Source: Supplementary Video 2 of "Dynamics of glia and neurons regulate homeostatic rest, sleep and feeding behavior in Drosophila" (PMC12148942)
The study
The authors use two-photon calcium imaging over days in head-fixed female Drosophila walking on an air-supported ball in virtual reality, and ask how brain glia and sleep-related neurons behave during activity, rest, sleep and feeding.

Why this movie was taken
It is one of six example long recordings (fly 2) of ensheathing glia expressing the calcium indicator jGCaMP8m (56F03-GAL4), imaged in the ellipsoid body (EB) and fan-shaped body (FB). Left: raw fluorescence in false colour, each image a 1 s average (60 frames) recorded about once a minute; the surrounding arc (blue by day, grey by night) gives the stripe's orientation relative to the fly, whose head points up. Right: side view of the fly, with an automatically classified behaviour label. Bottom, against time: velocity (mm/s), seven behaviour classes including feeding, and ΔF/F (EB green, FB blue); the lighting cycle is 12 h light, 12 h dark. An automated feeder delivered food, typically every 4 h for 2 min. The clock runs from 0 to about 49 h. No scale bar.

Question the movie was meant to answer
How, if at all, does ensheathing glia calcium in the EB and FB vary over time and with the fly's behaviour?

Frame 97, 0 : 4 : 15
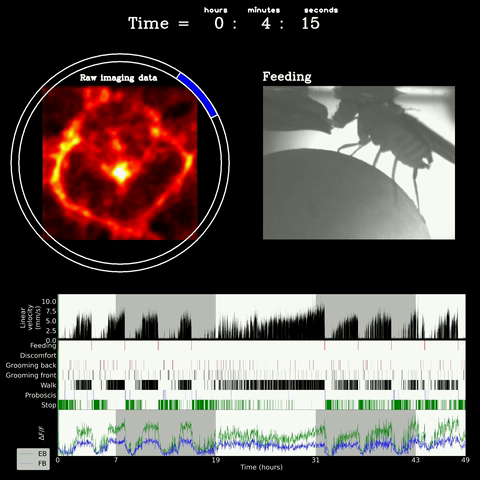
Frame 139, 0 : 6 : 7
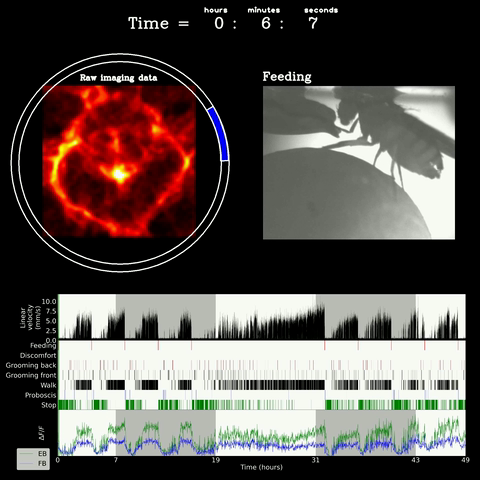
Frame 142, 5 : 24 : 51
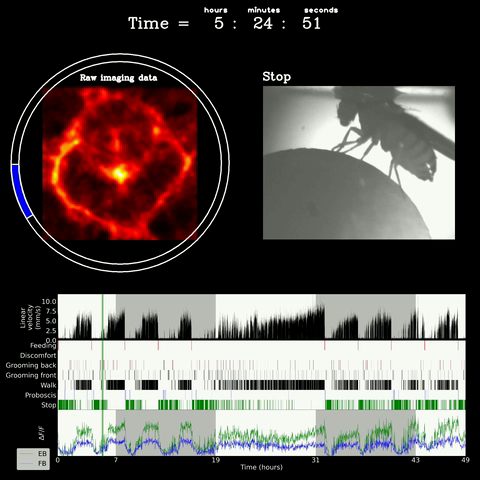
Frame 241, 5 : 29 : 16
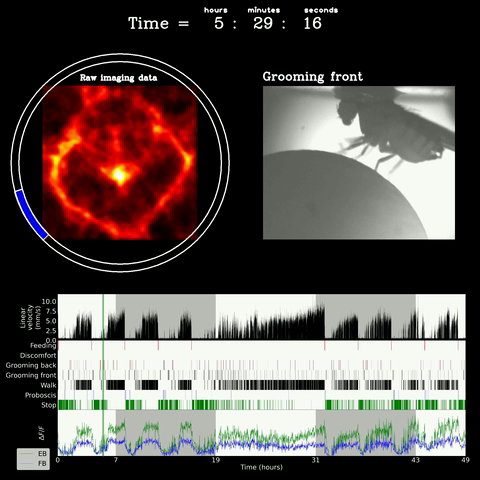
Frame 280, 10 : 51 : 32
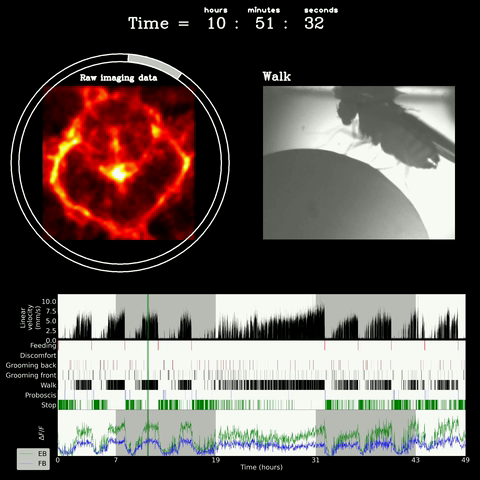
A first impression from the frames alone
Glial calcium begins to recover while the fly is still mostly at rest, before sustained walking returns. In the trace, EB calcium is leaving its trough near 5.4 h after only one short walking bout, with sustained walking starting about 6 h. In the images the whole pattern brightens by several per cent during moments scored Stop, without becoming sharper. The level is already raised during stopping at 37:58:42, and the image brightens about 5% while the fly is motionless in the last minutes of the movie. If glial calcium were only a readout of walking, it should not rise before walking. Inference: it may register returning hunger, arousal or nutrient depletion, and could even lead the switch to activity. Short bouts and slight plane shifts remain alternatives.

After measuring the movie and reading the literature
Glial calcium rises as the fly starts stirring
In all eight rests after meals measured in this fly, calcium in brain glia began to climb before steady walking returned, but the climb came as complete stillness broke up into grooming, leg movements and short walks, so there is no good evidence that it comes before movement or signals hunger.

First, what could not be tested: the movie's plots resolve only 5-7 minutes, so a calcium lead of seconds over the first movement can be neither shown nor excluded.

In fly 2, calcium in ensheathing glia falls after each meal while the fly rests and later climbs back. The first reader noticed that the climb starts before steady walking and wondered about returning hunger or arousal.

The timing is partly right. The climb preceded steady walking after 8 of 8 measured meals in this fly and 21 of 30 across six flies. But it did not begin in clean rest. After the 4 h meal the traces sit near the floor while Stop fills the record, and the FB turns as stillness breaks into grooming and a short walk. The fly moves during the clip itself. Two details go the other way: the EB steps up one plot bin before Stop breaks, and the image brightens once while the legs look still. Neither exceeds what line overlap and single one-second images could produce, but neither is disproved.

Of the supporting clips, 37:58 follows an hour with much walking. The last one brightens slowly with still legs. It is the only significant rise among eight still clips, its image is displaced, and grooming came just before. I cannot separate calcium from a change of focal plane there.

Wider tests favour movement. Calcium follows activity by zero to one bin in six of six flies. There is no average rise before 21 walking onsets, and in deep rest calcium mostly keeps falling, even late after meals, although these data are few and uneven across flies. Using the authors' time constants for this fly, 10-15% walking is enough to hold EB calcium near half maximum, about where it sat; the same calculation overshoots the FB.

The source paper already plots this ramp (S3d), fits it from walking and stopping (S21d), says rest epochs contain some walking, and assigns hunger to dFB neurons.

One loose end remains. What my walking model leaves unexplained grows with time since the meal in the EB of six flies, but passes a shift test in only three, and in only one for the FB.

My judgement: the early climb is real and ordinary, best explained by fragmented movement before steady walking (inference, about 75%). Hunger as a cause is untested and unsupported. Raw one-second velocity and calcium, restricted to intervals without leg or ball movement, would decide.

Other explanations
1. Focal-plane or registration drift plus noise in 1 s images. About 50% for the final clip; about 15% for the 5.4 h rise. FOR: displaced image and lower pattern match in the final clip; axial shifts up to about 10 um in Methods. AGAINST: the published, motion-corrected trace also shows the 5.4 h rise, and lateral shift does not remove the final rise.

2. Slow circadian rise independent of behaviour. About 10% as a contributor. FOR: reported in constantly fed flies. AGAINST: it takes about 12 h, and fly 2 shows the same turn after night meals.

3. Hunger, arousal or nutrient signal that leads activity. About 6%. FOR: residual grows with time since meal in the EB (3 of 6 flies pass the shift test), and the final-clip rise. AGAINST: 0 mean pre-onset rise over 21 onsets, falling calcium in deep rest late after meals, little support in the FB (1 of 6 flies), and EG staying high after feeding if the fly is kept active. Not tested: hunger itself, or any manipulation of it.

4. Passive ball drift counted as movement. Unlikely to matter: the stripe also drifts in still night clips while fluorescence falls.

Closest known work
Nearest: PMC12148942, the source (opened). Same recording, same ramp plotted and modelled from walking and stopping; hunger assigned to dFB neurons. Left as new: only the explicit description that the ramp starts in the mixed phase before sustained walking (8 of 8 meals in fly 2), which follows from its model.

PMC7338360 (opened, passages): mouse cortical astrocyte calcium rises 1-2 s before 60% of NREM and 72% of IS awakenings. Same: glial rise before awakening. Differs: species, seconds rather than tens of minutes, EEG/EMG scoring, no meals. It makes a short lead plausible but is no test here.

PMC11672293 and PMC10110578 (search results only, not opened): astrocyte calcium at sleep-wake transitions or arousal in mice. No paper on hunger-driven Drosophila glial calcium appeared in my search.

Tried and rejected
Two stripe-angle readings used a wrong ring centre, replaced by a check. First trace and meal extraction missed many EB columns and meals, replaced by; the fly 2 meal near 48 h was still missed and is not counted. My own fitted time constants vary widely and are not claimed. Output cut off in checks was completed in a check. EB is replaced by FB where lines overlap, so single-bin EB timing is unreliable. Applying the published constants assumes the authors' velocity-based walk equals the plotted walk class; bounds were fixed, not drifting as in the paper.

